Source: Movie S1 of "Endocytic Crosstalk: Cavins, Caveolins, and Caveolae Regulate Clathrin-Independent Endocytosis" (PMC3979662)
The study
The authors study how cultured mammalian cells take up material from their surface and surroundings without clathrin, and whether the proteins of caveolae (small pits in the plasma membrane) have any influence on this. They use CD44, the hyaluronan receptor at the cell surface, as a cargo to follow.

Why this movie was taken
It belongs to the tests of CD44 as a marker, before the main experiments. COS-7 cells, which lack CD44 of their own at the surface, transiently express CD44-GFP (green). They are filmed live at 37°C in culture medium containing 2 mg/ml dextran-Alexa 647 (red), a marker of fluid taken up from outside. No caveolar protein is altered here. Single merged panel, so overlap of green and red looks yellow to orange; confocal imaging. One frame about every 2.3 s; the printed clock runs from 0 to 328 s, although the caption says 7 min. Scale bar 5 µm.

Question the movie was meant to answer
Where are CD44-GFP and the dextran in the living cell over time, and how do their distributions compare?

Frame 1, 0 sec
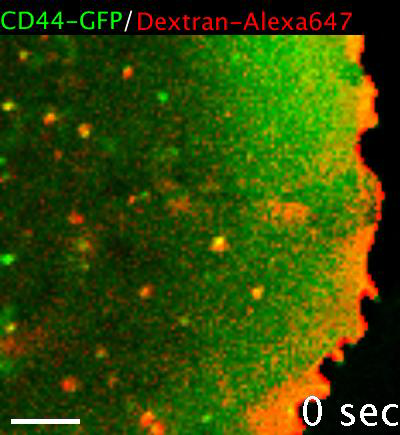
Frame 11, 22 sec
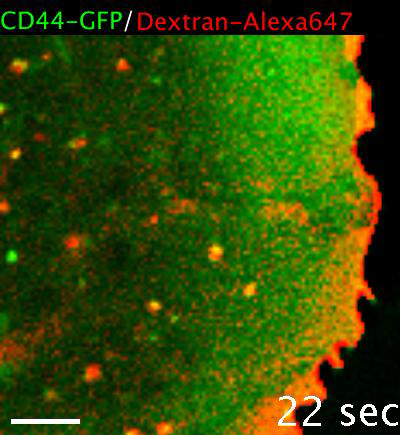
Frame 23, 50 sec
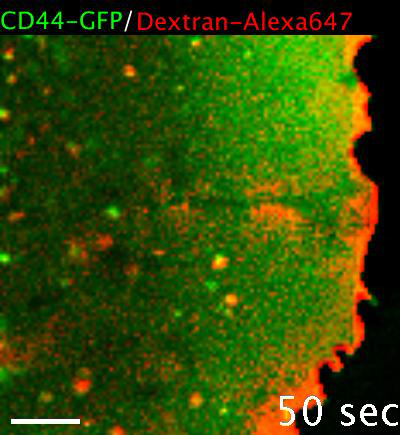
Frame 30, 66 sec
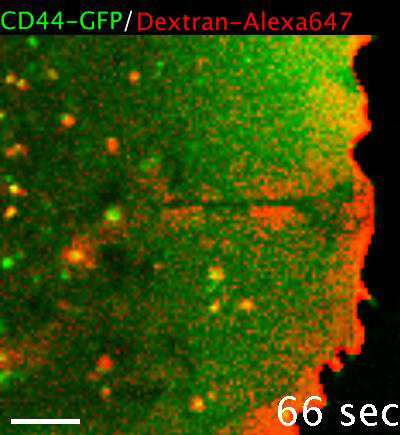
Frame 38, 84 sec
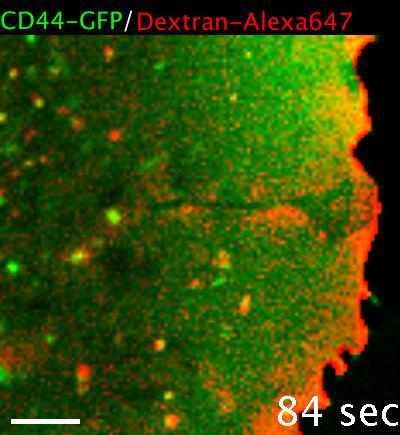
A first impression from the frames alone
A dark slit flanked by dextran-rich patches opens, fades, reopens and closes in the lamella. Frames: a thin strip low in both CD44 and dextran runs inward from the margin, with dextran-rich patches on its sides. It is weak at 0-22 s, sharp at about 66-111 s and faint around 157-191 s. It returns from 207 s, widens into a lens-shaped dark gap at about 253-298 s, and is nearly gone by 316-328 s. My notes do not explain it. Established: dextran outside cells fills any space above or below a thin lamella, while a section through thicker cytoplasm is low in both surface receptor and medium. Inference: the strip may be a thicker cytoplasmic rib or actin bundle, and the patches may be fluid pockets where the membrane lifts from the glass. If so, this is a local height or adhesion cycle lasting minutes, and the pockets could be hidden sites of ventral fluid uptake. Focus drift alone explains it poorly, because the strip keeps its place and changes shape locally, but drift could add to it.

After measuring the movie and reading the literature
Ordinary cell ridge, modulated mostly by imaging height
In one filmed cell, a lasting dark line bordered by brighter fluid marker seems to open and close twice, but most of this accompanies a brightness change across the whole view that suggests a shift in imaging height, while a smaller change in the line's shape looks truly local.

The decisive test, optical height, cannot be made: this is one plane of one cell, without a z-stack, interference reflection or actin. What follows separates the seen from the inferred.

Seen: a thin dark line in the dextran channel runs inward from the margin between brighter patches. It is not the blanking applied outside the cell, since no tested slit pixel is dark in both channels. The first reader's description needs correction. The line never closes. Its flanks brighten twice, from 76 at 157-191 s to 155 in the first and 124 in the second episode, while the slit itself changes less. It also shifts about 1 µm.

Much of the cycle is not private to the line. CD44-GFP rises in the cell centre and falls in the lower lamella when the flanks brighten. The centre/lamella ratio plus time explains 73% of flank variance, and fast fluctuations agree at zero lag (r=0.45, p=0.008). I infer that the section height moved, by focus drift or whole-cell height change, over a persistent rib with medium beside it (about 0.60 as main cause).

Several results oppose a focus-only account. The raw correlation is not significant (p=0.10); upper-lamella CD44 does not follow. A model fitted on one half of the movie predicts the direction of the other half (r=0.86, 0.66) but not its level (R2 -0.77, -0.32). The flanks rise more than all 133 control patches in both episodes. A CD44-poor spot in the slit deepens between episodes more than at all 133 control positions, while inner parts of the same slit become shallower. Controls contain no rib, so this does not prove independence from focus, but a local shape change of this one rib is probable. Its cause is untested.

Hidden fluid uptake gained no support: no convincing vesicle birth among three tracks entering the zone. Two began inside it but match the already visible endosome. Small carriers would be missed.

The other movie, one different cell, shows no equivalent. Figure S2 displays the line without comment; Figures S1 and 1 do not bear on it, and passages read discuss only colocalisation. The nearest opened paper, on adhesive ventral actin waves, measured membrane-glass contact with IRM and TIRF and describes propagating waves. Radial stress fibres are a known possible scaffold.

Conclusion: an ordinary persistent rib, whose striking cycle is probably mostly a section-height effect, plus a smaller local change in one cell. Low interest until repeated with a z-stack.

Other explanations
1. Local rib deformation, height or adhesion change: ~0.30 as main cause, and probable (~0.6) as an added contributor, seen in 1 line in 1 cell. For: local CD44 spot beyond 0/133 controls and opposite changes along the slit; width 10 vs 14 px at similar ratio (0.61, 0.58). The margin also cycles (edge position 64, 78, then 71-72 px at about 61, 164 and 246 s), which could be cell movement. Against: field-wide CD44 covariation; the edge is an image mask and may move with focus. Adhesion itself untested.
2. Flank recesses as uptake sites: ~0.05. For: flank red up to ~3-fold plain lamella. Against: 0 convincing vesicle births. Three tracks entered the zone: one came from below; two began inside it, at 253 s and 305 s, but at positions of the already visible bright endosome, so I read them as broken tracks (inference). The detector found 11 lamella tracks, longest 68 points. Dim or small carriers would be missed.
3. Blanking, saturation or frame artefact as cause: ~0.02.
4. Fixed scratch or debris: ~0.02; the row moves and tracks margin registration (Spearman 0.93). Registration had jumps, so how much of the movement is stage drift is unknown.

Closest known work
Nearest opened: PMC3206032 (passages), ventral F-actin/integrin waves that bring membrane close to the coverslip, shown with IRM and TIRF. Same: local membrane-substrate change over minutes. Different: propagating waves with adhesion and distance readouts; here a persistent radial line with neither. PMC3718327 (opened in passages): dorsal stress fibres elongate from leading-edge adhesions, a plausible but untested scaffold. Abstract/search opening only: PMC4714978 (ventral stress-fibre assembly), PMC5989133 (dye exclusion for red-cell shape), PMC5943362 (focus control in time-lapse). Left as new: only a local shape change of one dextran-bordered rib, one cell. No paper describing this was found in 10 searches, which were limited to titles and abstracts.

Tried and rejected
Masking as cause; duplicate/spliced frames; fixed glass mark. Lower and upper lamella red as focus controls correlate weakly with contrast (0.30, 0.31), which spoke for a local change; regional CD44 maps then showed field-wide covariation. Focus-only account: failed held-out level prediction and the local-control test, so I lowered it from 0.70 to 0.60 and withdrew the label 'artefact'. Vesicle birth at flanks: 0 convincing cases. Margin registration jumped near 170 and 260 s; amplitude not used.

